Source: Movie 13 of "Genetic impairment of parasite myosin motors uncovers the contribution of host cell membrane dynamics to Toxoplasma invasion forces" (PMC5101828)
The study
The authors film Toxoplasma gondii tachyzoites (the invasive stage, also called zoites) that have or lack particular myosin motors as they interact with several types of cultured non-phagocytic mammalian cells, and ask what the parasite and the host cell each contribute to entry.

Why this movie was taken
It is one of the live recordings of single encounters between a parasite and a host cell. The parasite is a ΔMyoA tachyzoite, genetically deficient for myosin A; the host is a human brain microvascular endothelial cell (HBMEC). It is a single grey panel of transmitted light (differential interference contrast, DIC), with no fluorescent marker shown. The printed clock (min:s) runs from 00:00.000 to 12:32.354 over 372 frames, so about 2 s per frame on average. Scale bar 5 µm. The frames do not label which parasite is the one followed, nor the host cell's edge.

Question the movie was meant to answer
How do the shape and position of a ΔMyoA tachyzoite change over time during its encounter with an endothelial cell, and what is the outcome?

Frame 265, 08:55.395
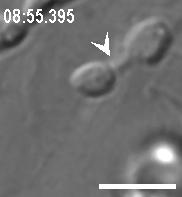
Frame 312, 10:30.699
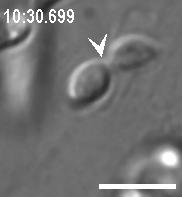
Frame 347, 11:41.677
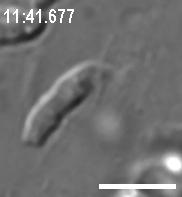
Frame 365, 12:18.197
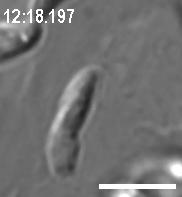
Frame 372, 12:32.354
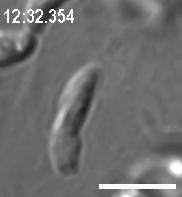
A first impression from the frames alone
Slow extrusion switches to sudden release, leaving a hollow pocket that collapses. Seen and recorded in the notes: the far end advances at about 0.025 µm/s until 11:29, then by about 2.5 µm in 12 s. The leading half becomes clear within a thin rim (11:33-11:36) and collapses, and one continuous body is present by 11:41. Inference: a yield event at the ring or its anchorage releases stored elastic energy. The fast phase averages about 0.2 µm/s, close to the gliding-burst speed reported for MyoA-deficient zoites, so a residual motor that suddenly loses its load is an equal contender.

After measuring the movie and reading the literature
Trapped parasite snaps back out in seconds
In one filmed encounter, a motor-deficient Toxoplasma pinched almost in two at a host cell's surface slid back through the pinch in about eight seconds, briefly leaving a pale pocket that collapsed.

This is one event, in a movie with no membrane or junction label, and 0 of 5 other movies opened repeats it. What happened is measurable; why it happened is untested.

For more than eleven minutes a ΔMyoA parasite is pinched into two lobes at a junction on an endothelial cell. The switch from slow extrusion to sudden release is real. The outside end creeps at 0.02-0.03 µm/s until 11:29, then covers 2.27 µm in 8.1 s, about tenfold faster, and nearly stops. A static object moves less than half a pixel and the clock is regular, so neither drift nor missing frames explains it.

In the first three fast intervals the outside body lengthens from 3.7 to 5.1 µm while its front, read by eye, stays at the junction, and the opposite tip draws in by about 1 µm. That suggests material passing through the pinch from one lobe to the other. A stiff parasite gliding away would translate; this one stretches and stops. An elastic body cut loose should move fastest at once; here speed peaks late, at 0.43 µm/s, and exponential recoil fits worst of three simple curves. Thirteen points and a one-interval peak make this a preference, not proof. I favour squeeze-out over recoil or a residual motor. Against me: lobe areas could not be measured cleanly, and the two waist estimates disagree about whether the ring opens first.

The pocket is visible for two frames: the lobe brightens almost to background inside a persisting rim, then the rim goes. Fine texture does not clearly fall, so 'hollow' rests on mean contrast and shape. It could be a vacated host sleeve, the parasite's own envelope, or partly optical. Which lobe is apical is also unlabelled. A blurred floating object passes beside the junction in these frames and may have been the trigger, though the leak preceded it and other passing objects caused no release.

The other movies were sampled as stills, so a brief snap could be missed. Entry in Movie 12 shrinks the outer lobe smoothly; failure in Movie 14 loosens over minutes.

The authors already report the outcome: the zoite is almost split and released damaged, through compressive host ruffles and rupture of the interaction. Fig. 6c skips the release. The nearest other paper opened, PMC6893294, reports motor mutants that stall and are pushed out of the junction. What is left as new is the time course of one release and its brief pocket.

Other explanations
1. Pure elastic recoil after a sudden yield, the first reader's favoured account (about 0.15). For: follows a long hold and ends in a straighter body. Against: speed broadly rises and peaks late, and exponential recoil fits worst. A gradually failing ring or changing drag would soften this.
2. Residual motor (for example MyoC) suddenly unloaded (about 0.10). For: mean speed is in the range the first reader quotes for mutant gliding bursts (not verified in a paper). Against: the body lengthens instead of translating, and net motion ceases (-0.0007 µm/s, frames 352-370, a check, within a noisy drifting interval).
3. Disturbance by the blurred object passing beside the junction at frames 338-350 (about 0.15, as trigger). For: coincident in time and place. Against: slow extrusion began beforehand, and blurred objects passed near frames 191, 308-312 and 334 without release. Not excluded.
4. Focus or drift artefact (under 0.03 for the displacement; about 0.15 for part of the pocket look). The static object is stable to 0.4 px and the far tip also retracts in plane.
Pocket identity, not testable without a label: vacated host membrane sleeve (about 0.5), parasite bleb or empty pellicle (about 0.35), optical (about 0.15). Which lobe is apical is also unlabelled, so 'leading half' is inferred.

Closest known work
PMC5101828 (opened): source; same event, release and damage reported; kinetics and pocket not found in the passages read.
PMC6893294 (opened, passages): closest independent case. Acto-myosin mutants including myoA KO stall for up to 8 min, and some invading parasites terminally stall 'before being pushed out from the TJ' (Fig. 2F, Movie EV5). Same: stall, constriction, backward expulsion. Differs: no expulsion speed or emptied pocket in the passages read; I did not see its movie.
PMC4316648 (opened, passages): about 20% of toxofilin mutants fail and disengage from the host membrane, with RON2 capped rearward and shed. Same: failed entry after a junction forms. Differs: motor-competent parasite.
PMC3954763 and PMC5242020 (not opened, search results only): MyoA-complex mutants remain motile and invasive.
Left as new: the time course of one release, and the transient pale pocket.

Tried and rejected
Automatic lobe areas by thresholding: contaminated by the arrow, passing objects and fill failures, so volume conservation is not claimed. Minimum-waist measurement gave no clean trend, which counts against a demonstrated ring opening. Far-tip position after frame 344 is unreliable because the rim drops below threshold. High-pass texture did not show emptying although mean contrast did. Stage drift and spliced time were tested and excluded for frames 330-348. Literature searches aimed at failed entry or ejection gave no measured release speed in the openings shown.

